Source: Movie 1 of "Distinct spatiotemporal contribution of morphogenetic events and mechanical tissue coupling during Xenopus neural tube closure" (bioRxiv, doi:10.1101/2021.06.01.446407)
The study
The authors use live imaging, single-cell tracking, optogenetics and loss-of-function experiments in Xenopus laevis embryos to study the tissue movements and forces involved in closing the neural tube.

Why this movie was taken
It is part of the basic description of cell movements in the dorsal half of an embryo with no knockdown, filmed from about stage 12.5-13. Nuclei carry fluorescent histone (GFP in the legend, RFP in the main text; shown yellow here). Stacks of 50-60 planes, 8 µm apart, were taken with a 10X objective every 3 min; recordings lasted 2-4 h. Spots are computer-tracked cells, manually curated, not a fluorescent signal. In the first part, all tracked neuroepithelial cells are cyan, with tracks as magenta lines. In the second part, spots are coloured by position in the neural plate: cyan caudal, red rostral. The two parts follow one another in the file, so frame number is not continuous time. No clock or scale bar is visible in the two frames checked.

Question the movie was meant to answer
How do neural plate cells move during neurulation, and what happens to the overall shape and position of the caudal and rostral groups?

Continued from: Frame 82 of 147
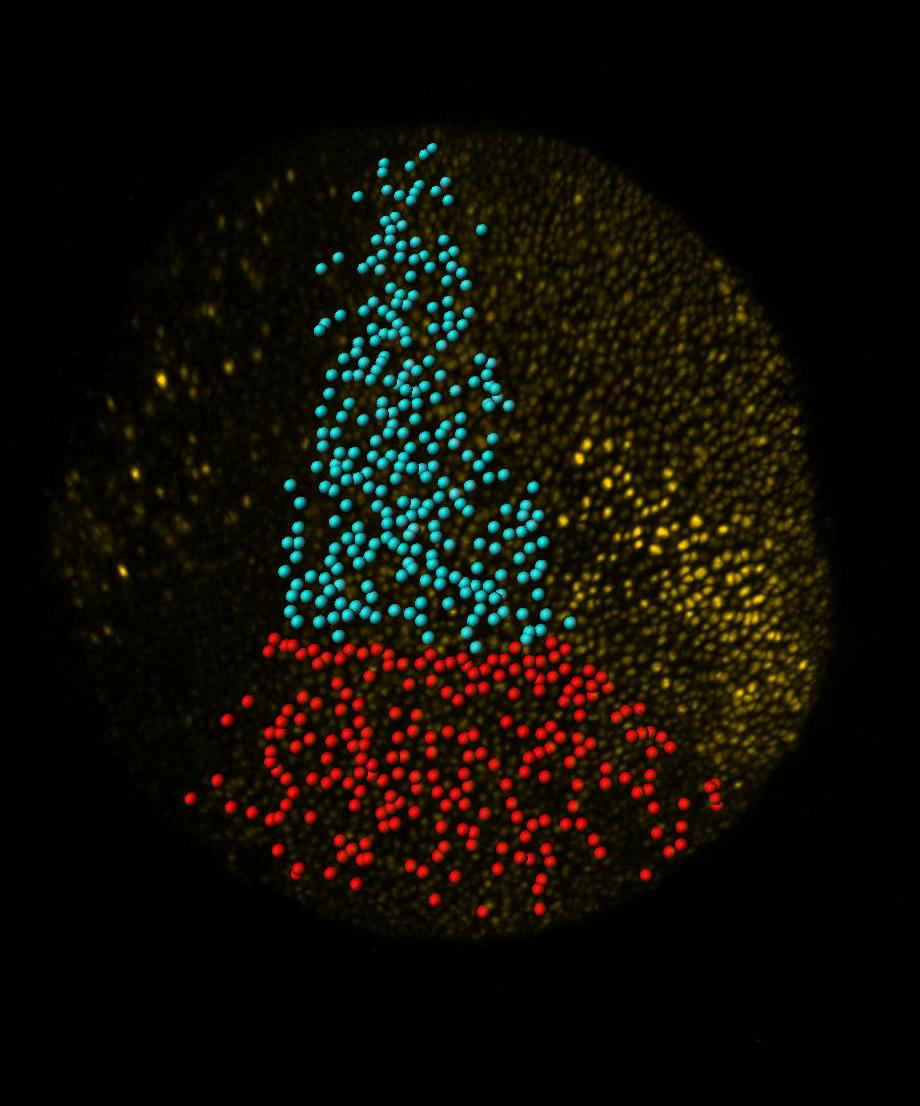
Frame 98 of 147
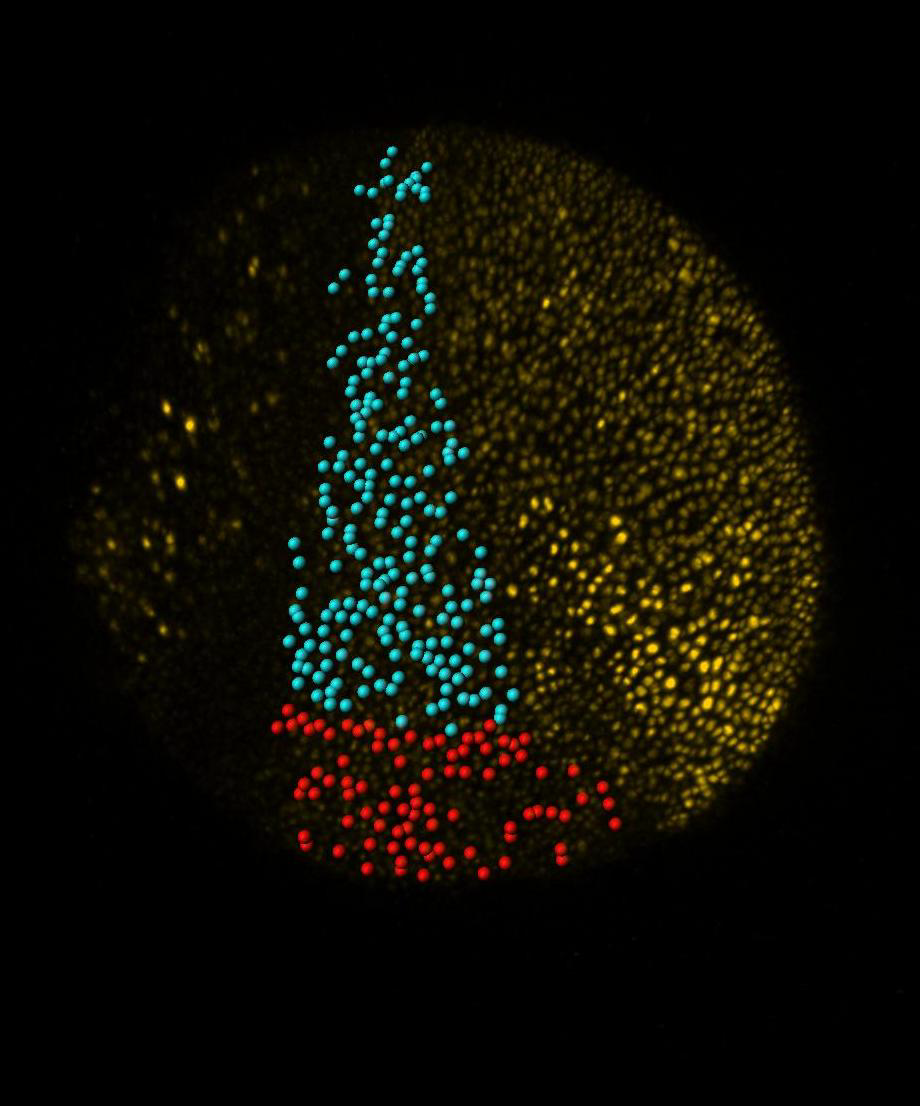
The caudal neural plate keeps converging at an undiminished rate while its extension slows, and the rostral plate now also narrows as it is carried headward. The caudal group becomes 15-18% longer and nearly a quarter narrower, more so toward the tail, with its tail tip nearly fixed, so its added length again pushes the border headward. Because narrowing now outpaces lengthening, its projected area falls by roughly a tenth. Tilting of the plate into rising folds, or apical constriction, could add to intercalation here; nuclei alone cannot tell. Its slender tail half suggests that convergence is furthest advanced in prospective spinal cord.

Rostral cells on both flanks move inward, narrowing that group by about a sixth. The group's sharp shortening is not safe evidence of compression: more than half of its spots are lost, probably because cells curve out of view or tracks end, and in the last frame the front spots disappear together as the visible head end of the embryo is abruptly cut short.

Untracked nuclei on both flanks still travel inward, shifting headward beside the front half of the plate but tailward beside its tail end, so presumptive non-neural ectoderm follows the plate. Caudal spots also thin out, possibly as cells sink between folds, but fold contact is not resolved.

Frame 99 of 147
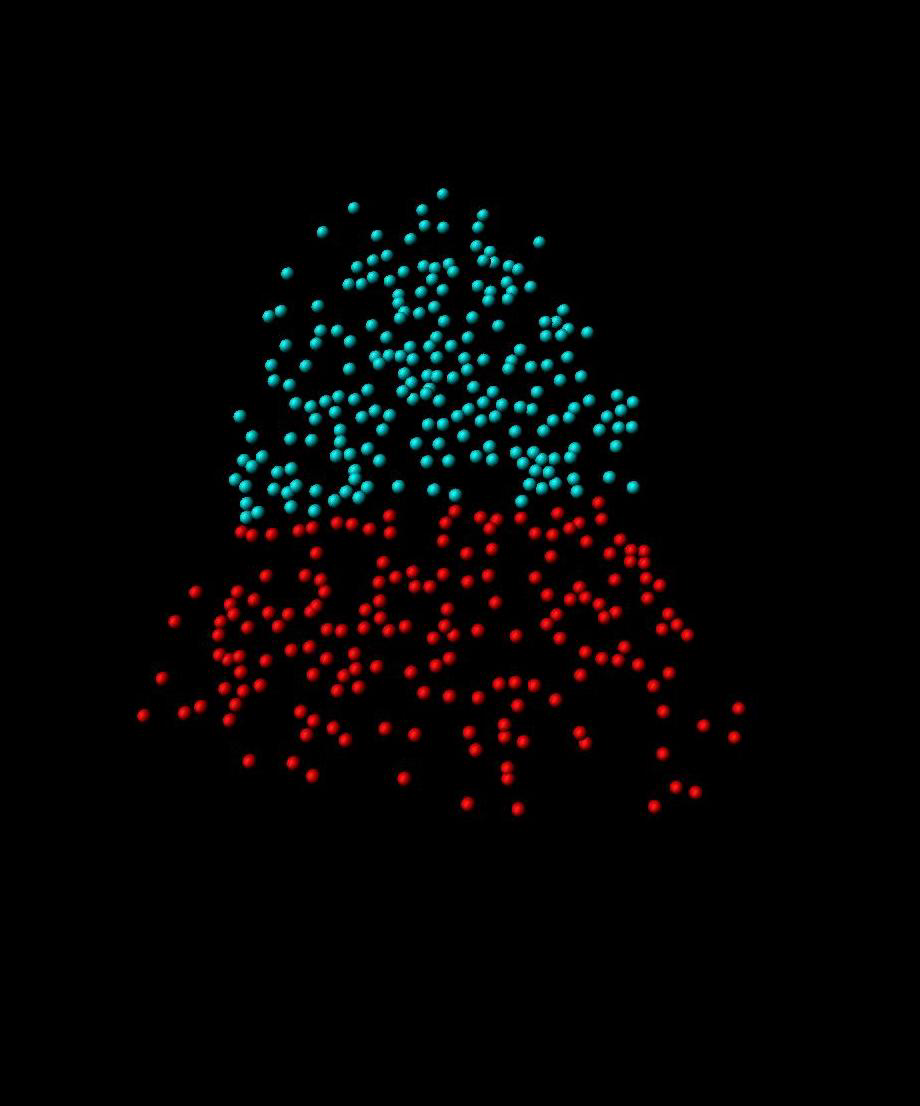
The neural plate is open and broad again because the movie has restarted at another cut, so this is not tissue relaxing. The sorted caudal and rostral cells are back in exactly the positions that opened the second part, so the same tracks are replayed, now without the histone signal, and surrounding ectoderm and the embryo's edge can no longer be judged.

The reset lets start and end of the same embryo be compared. The caudal group began roughly as wide as long and ended about 1.8 times longer and about half as wide: a little over half beside the rostral group, under two-fifths near the tail. Its projected area thus fell only by about a tenth, as expected if cells mainly rearrange rather than grow, although curvature and bending limit that estimate. Most added length went headward, with only a small tailward shift.

Rostral cells along the border ended more than a third closer together across the plate, so the rostral plate also converges, but less than the caudal plate. The front remains uncertain because its spots were lost.

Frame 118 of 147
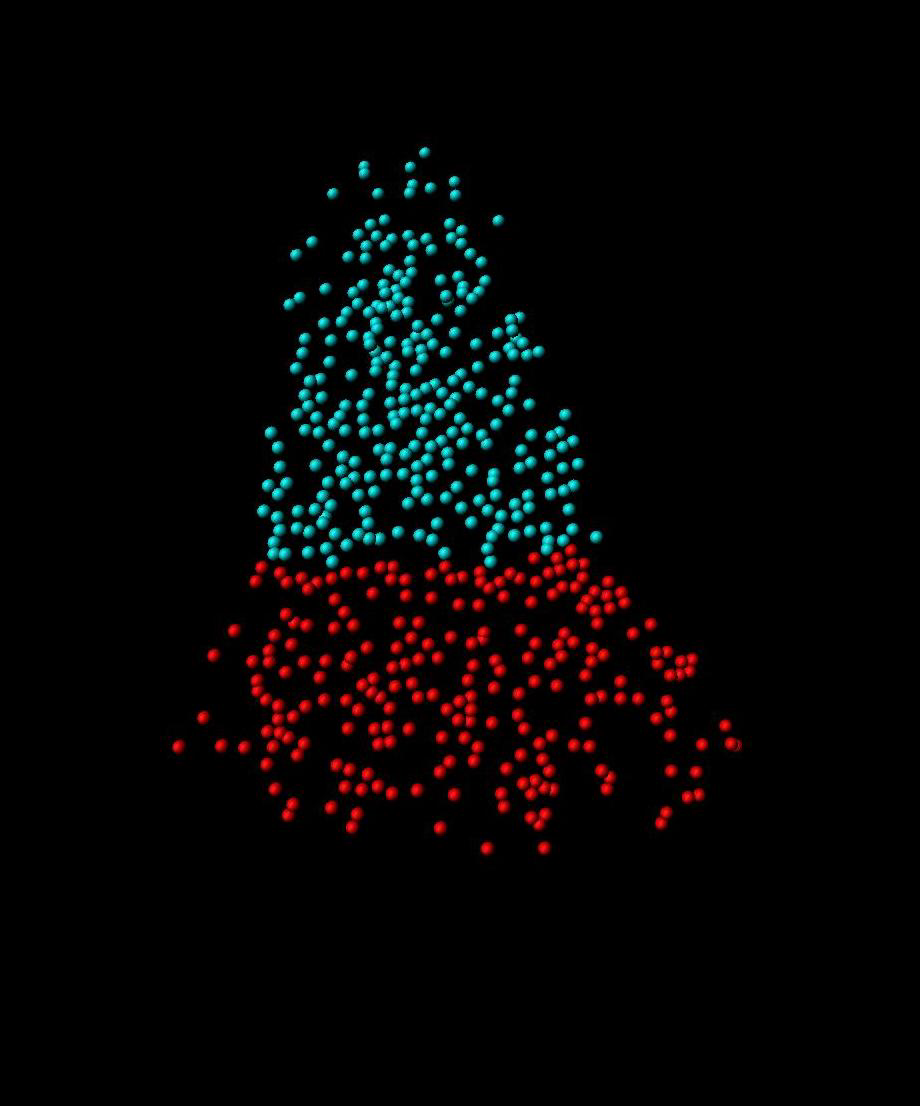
The caudal neural plate again converges and extends while the rostral plate is carried headward. Every tracked cell takes the same course as in the first sorted run, so this is the same recording replayed, not independent confirmation. Caudal cells draw in from both flanks, leaving their group about a quarter narrower, a little less beside the rostral group, and a quarter to a third longer. The tail tip moves caudally from the start, whereas the border barely shifts at first and then advances steadily, without evident mixing.

The rostral group keeps nearly its length and narrows modestly, mostly beside the border; farther forward, one flank moves inward while the other mainly advances, so sideways drift may contribute. Rostral cells are thus probably pushed by caudal intercalation more than they rearrange themselves.

Several single cells, including ones at the rostral front and tail tip, become close pairs by division. The study's lineage-coloured tracking (Movie 2) counts about a fifth of tracked cells as daughters by this time, in both regions, whereas the sharp rise in spots at the very start comes mostly from added tracks. Division cannot by itself explain narrowing.

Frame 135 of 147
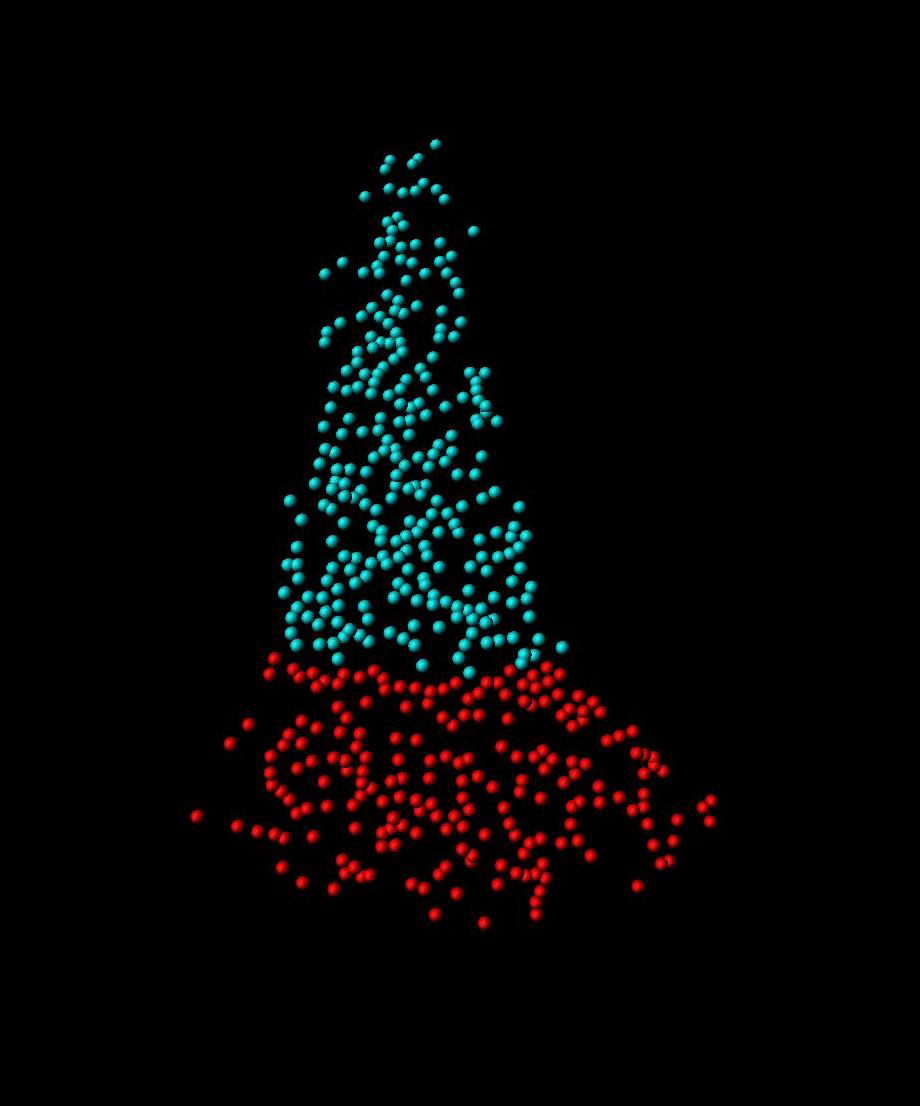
The caudal neural plate keeps converging and extending steadily, pushing the rostral plate headward, as in the first run that this replay repeats. The caudal group becomes nearly a third longer. Headward displacement climbs almost evenly from near zero at the tail tip to its maximum at the border, so every level stretches, by about a third near the tail and a fifth beside the border, as expected of intercalation along the whole group.

Narrowing follows the same gradient: the group loses a bit over a quarter of its width near the tail, about a quarter mid-group and a fifth beside the border. Each level therefore gains about as much length as it loses width, and its projected area hardly changes. This pairing is what intercalation should produce, so apical constriction or tilting of rising folds need not be invoked yet, although tracked positions cannot exclude them.

Both rostral flanks move slightly inward, and the rostral group shortens by about a tenth because its rear outpaces its front. Most of its spots persist, so here track loss is not the main cause; mild compression or foreshortening on the curved head remains possible. The border stays unmixed.

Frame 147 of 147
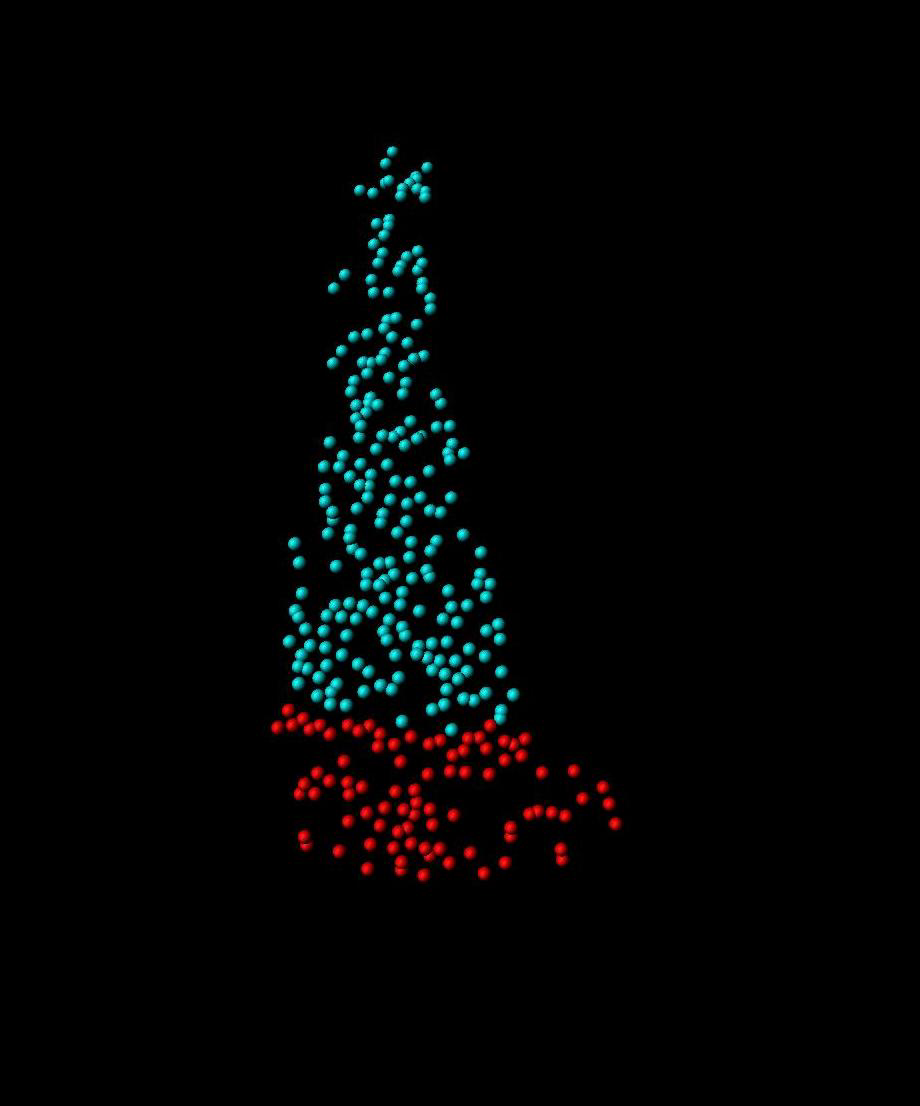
The caudal neural plate is still converging and extending, and the rostral plate now narrows as it is carried headward. The tail tip stays almost fixed while the border advances steadily, then slows slightly, so the caudal group lengthens by about a tenth. Mid-group width falls by roughly a fifth, mostly because one flank moves inward while the other slides headward, so drift or tilt may contribute. Narrowing now exceeds lengthening, and projected area drops by about a tenth. Continued intercalation, with apical constriction or rising folds adding to the narrowing, probably explains this.

The outermost rostral cells on both flanks move inward and headward until their tracks end, so that convergence is real. The later collapse of the rostral outline is not: more than half its spots vanish, and cells at the front advance at only about half the border's speed before being lost, probably as they curve out of view. The last front spots go together in the final frame, where the histone run showed the visible head end itself cut short. Caudal spots thin too.

Overall, the caudal plate becomes a long, slender strip, while the rostral plate stays broader and is displaced headward with its border unmixed. Without labelled folds, closure itself is not shown.

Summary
The open neural plate converges on its midline and extends head-to-tail as a connected sheet, mainly through its caudal half. The movie shows three 49-frame passes of one recording: the nuclei of frames 1-49 and 50-98 match, and frames 99-147 repeat the same spots without histone. At one frame per 3-min stack, each pass lasts about 2.4 h. In frames 1-49, neighbouring cells follow nearly parallel paths inward and headward. In frames 50-98, the tail tip first moves slightly tailward while the caudal-rostral border barely shifts. By about 1 h (frames 69, 118) the caudal group is a quarter to a third longer and about a quarter narrower. It ends about 1.8 times its starting length and half as wide. In the last 45 min or so extension slows while convergence does not. The rostral group is carried headward, narrowing less. Intercalation, known from other work, probably drives this, aided by mesoderm and, perhaps late, apical constriction or rising folds. Nuclei alone cannot separate these, and fold contact is never resolved.

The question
Caudal cells move medially while spreading along the axis, so their broad group becomes a long, slender strip whose tail end shifts little. Rostral cells travel mainly headward; their group narrows by a bit over a third beside the border, stays broader than the caudal strip, and does not visibly mix with it. The movie answers clearly for caudal shape and rostral displacement (compare frames 50, 69 and 98, or 99, 118 and 147; paths in frame 35). It answers only partly for final rostral shape: many rostral spots vanish late, probably as cells curve out of view, and the front is cut off in the last frame of each pass. Replay adds no independent embryo, and neither driving force nor closure is shown.

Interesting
First, headward displacement rises almost evenly from tail tip to border, suggesting extension distributed along the caudal plate that pushes the rostral plate. I am confident of the gradient, but not of the push. The study's Movie 6, where headward movement of rostral cells is lost after Vangl2 knockdown, fits a push but does not show where Vangl2 is needed. Blocking planar polarity only caudally, or cutting along the border, should reduce rostral advance if the push is real.

Second, the caudal plate trades width for length almost exactly for about 1.75 h, then narrows faster than it lengthens, so projected area falls by about a tenth (frames 86-98, 135-147). Intercalation may be giving way to apical constriction or folding; the study's Movie 11 is described as showing constriction after intercalation, without overlap. Confidence is moderate, because curvature, sideways drift and lost tracks matter. Membrane labelling with three-dimensional surface reconstruction would separate them.

Third, flank cells follow the plate inward. Many on one flank were tracked as neuroepithelium in the first pass but left out of the later groups, so my label "non-neural ectoderm" is uncertain. The movement is clear; whether these cells push or are pulled is not, and published views differ: deep non-neural cells may pull the sheet medially (PMC5106510), or surface ectoderm may only be permissive (PMC9868421). Plate-border and epidermal markers would identify them, and laser cuts beside the plate would test their mechanical role.

